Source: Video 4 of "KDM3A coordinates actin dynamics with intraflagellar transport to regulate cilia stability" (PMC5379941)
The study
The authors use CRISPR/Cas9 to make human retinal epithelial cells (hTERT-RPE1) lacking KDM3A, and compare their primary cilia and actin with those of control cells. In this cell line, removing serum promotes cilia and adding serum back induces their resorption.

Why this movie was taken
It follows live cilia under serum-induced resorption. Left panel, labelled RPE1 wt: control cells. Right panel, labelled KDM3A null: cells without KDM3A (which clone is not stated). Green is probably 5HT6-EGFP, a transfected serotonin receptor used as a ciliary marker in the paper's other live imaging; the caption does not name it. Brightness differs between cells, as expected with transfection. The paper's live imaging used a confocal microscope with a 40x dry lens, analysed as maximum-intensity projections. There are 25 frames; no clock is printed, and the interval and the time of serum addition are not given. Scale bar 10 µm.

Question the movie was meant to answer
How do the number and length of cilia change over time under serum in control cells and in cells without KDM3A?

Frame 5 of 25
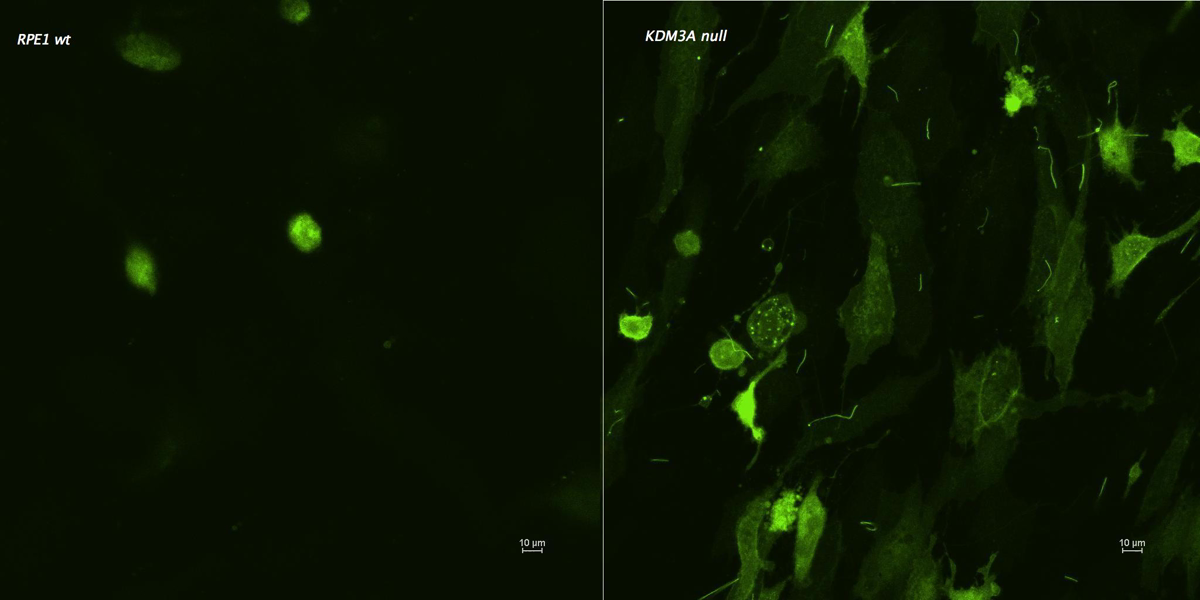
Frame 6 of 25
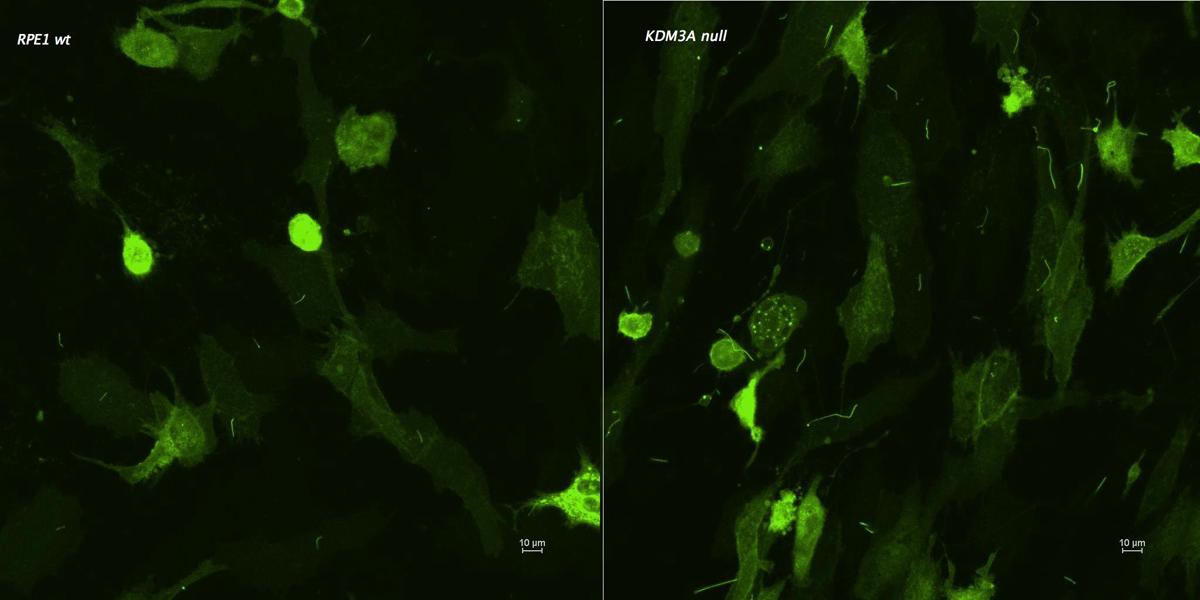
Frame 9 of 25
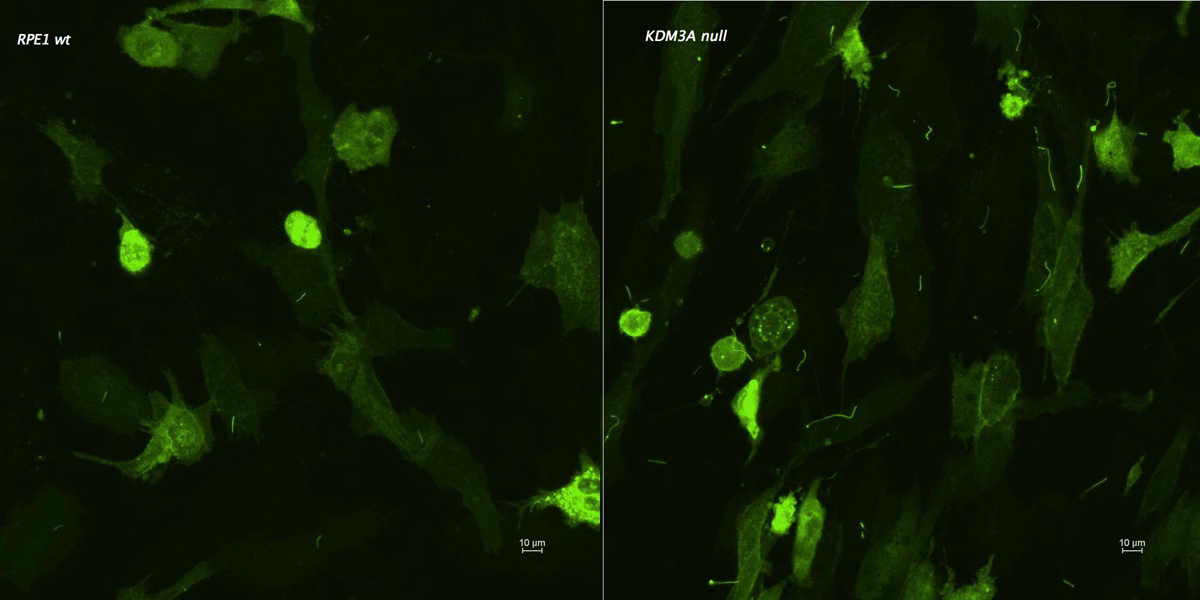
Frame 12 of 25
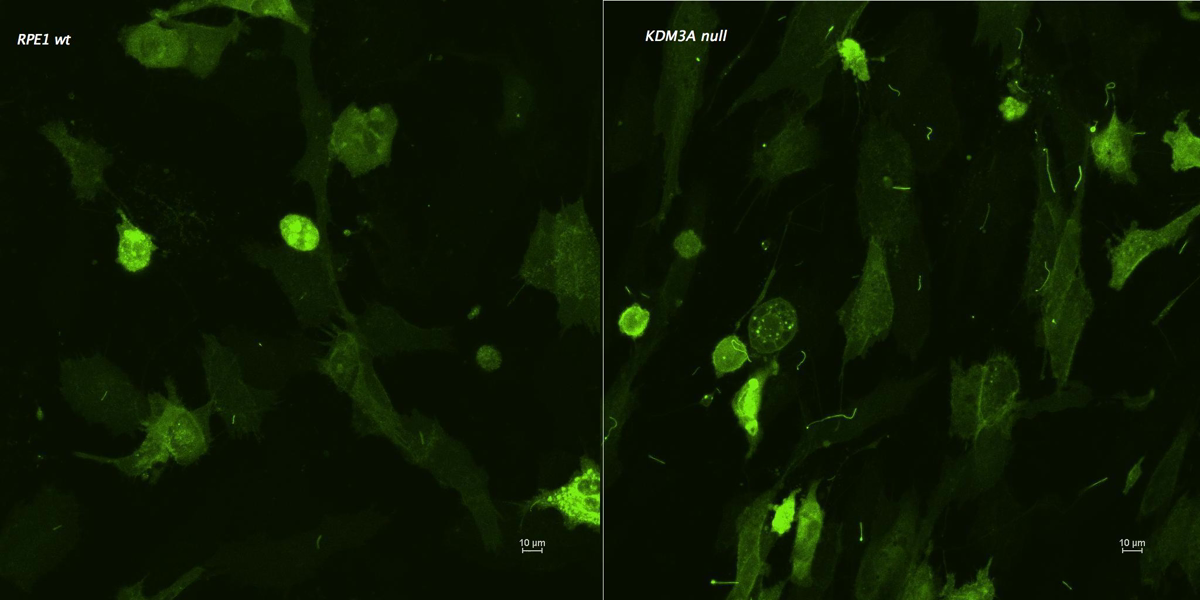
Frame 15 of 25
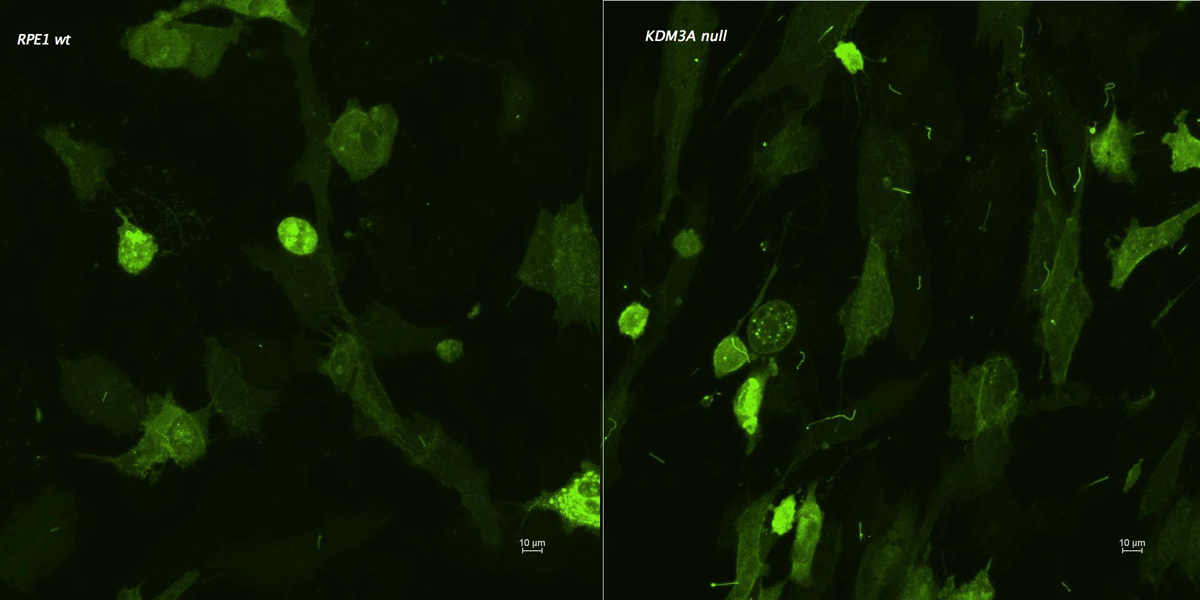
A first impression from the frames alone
Cilia on two nearby control cells become irregular almost together, then go within a few frames. Seen: both cilia are smooth rods in frame 9 and look segmented or kinked by about frame 10. One then breaks into a rod plus a dot and is a speck by frame 14, while the other dims and shortens. Their cell bodies stay in focus and spread. Serum-induced loss is known to be asynchronous between cells, so near-coincidence in neighbours is unexpected. Inference: a shared local trigger, such as a calcium event, a paracrine signal or phototoxicity, or a matched cell-cycle position. Two cells are few, so chance remains possible.

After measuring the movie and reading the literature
Serum timing likely explains paired cilium loss
Two control cells do lose their cilia almost together, but all 4 of the 10 followed control cilia that were lost began to go within five frames of serum being added, including a distant one in step and a nearer one out of step, so no signal between neighbours is needed.

What could not be tested comes first. No other movie of the paper shows serum-induced loss in these cells, and there is no mock medium change, calcium reporter, axoneme label or raw stack. The case rests on 10 hand-picked control cilia in one field, 4 of them lost.

The observation holds. Cilium C1 falls from 7.2 to 1.7 µm between frames 9 and 13, and C2 from 9.3 to 3.3 µm between frames 9 and 14. C2 shows a rod with a distal knob at frame 10, then a shorter rod, then a speck. Cell bodies keep their brightness and registration is steady to under a pixel. Four cilia in the same panel are stable throughout, and one that seems to tilt shortens and returns, whereas C1 and C2 never do.

The interpretation is not supported. A common trigger is already documented: the supplement says resorption starts at frame 5, and at that frame both panels jump and the control field blurs. Frame 10 is about 15-24 minutes later, since the legend's own timings disagree. None of the 4 lost cilia fades before frame 5, and 4 of 4 begin to fall by frame 10.

Nor is the pair special. C8, 92-116 µm away, breaks into rod plus dot at frames 9-12. C3, between the pair, had collapsed by frame 7. C4, closer to C2 than C1 is, was kept. Among the 4 losers, time difference does not grow with distance (correlation -0.63), though four points cannot exclude a local effect.

Some measurements go the other way. The lost cilia are mildly clustered (0.029, or 0.086 without two top-edge cilia; post hoc), which would fit sister cells or local density. Six of 10 cilia were kept, below the 'most resorbed' of the legend, and one of those, C10, shortens ambiguously. Two of 18 traces in the mutant panel also ended low, so that panel is not used as a control.

Seen: loss, order and distance. Inferred: serum rather than handling as the cause, and shedding or tip scission as the mode. Serum-starved control cells in Video 1, labelled 5 of 5 stable, keep their cilia at a slower frame rate.

Mirvis and colleagues already describe semisynchronous, heterogeneous serum-induced loss with stubs and gaps, and the source paper plots bulk loss. The likely answer is an ordinary serum response with a chance pairing.

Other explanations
1. Local calcium, paracrine or contact trigger shared by C1 and C2: about 7%. For: near-equal onset 68 µm apart; mild clustering of the 4 lost cilia. Against: C3, nearest to both, is out of step, C4 is kept, C8 is in step from about 100 µm. Untested: calcium.
2. Matched cell-cycle position or sister cells: about 9%. Could explain why 4 of 10 respond and their clustering. C8 would have to share it. Untested: no lineage or cycle marker.
3. Phototoxicity: about 3%. Against: 6 of 10 control cilia in the same field are kept, and minus-serum control cilia persist, though imaged less often. A no-serum control at the same frame rate is missing.
4. Tilt, focus or projection: about 1%. Against: loss is irreversible and cell bodies stay flat.
5. Shear or temperature change at the medium change instead of serum: not separable here, and counted inside the best explanation because it is also dish-wide.

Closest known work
PMC6699714 (Mirvis 2019; passages opened) is nearest. Same: ciliary receptor-GFP live imaging after serum, 'semisynchronous' loss, Gradual/Instant/Combined events (11, 32 and 26 of 69), stubs and discontinuous axonemes, heterogeneity between cells. Differs: IMCD3 kidney cells, completion most frequent at 1-3 h (here losses start within about 25 min), faster frames. The passages had no neighbour test.
PMC13390617 (disassembly review; keyword passages only): nothing on neighbour synchrony in them.
PMC5660509 and PMC6891077 (cilia excision): could not be opened; leads only.
PMC5379941 (source): bulk serum-induced loss in the same cells.
Left as new: only the post hoc spatial clustering of 4 lost cilia, which is weak.

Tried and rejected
Focus loss, bleaching and drift and tilt (C9 as comparison). Automatic detection of elongated spots mostly picked cell edges, so cilia were chosen by eye. Uniform-onset test: three of four onsets within one frame in 6% of draws, all four in frames 6-10 in 0.4%; serum at frame 5 explains this, so it says nothing about neighbours. Null panel: 18 positions tracked; most kept signal, but those starting at (y217,x380) and (y528,x260) ended at about 29% and 20% of their start, (y40,x410) lost about a third, and (y238,x580) among others jumped between objects. Identity was not verified, so no null loss count is claimed and null stability is not used as evidence.

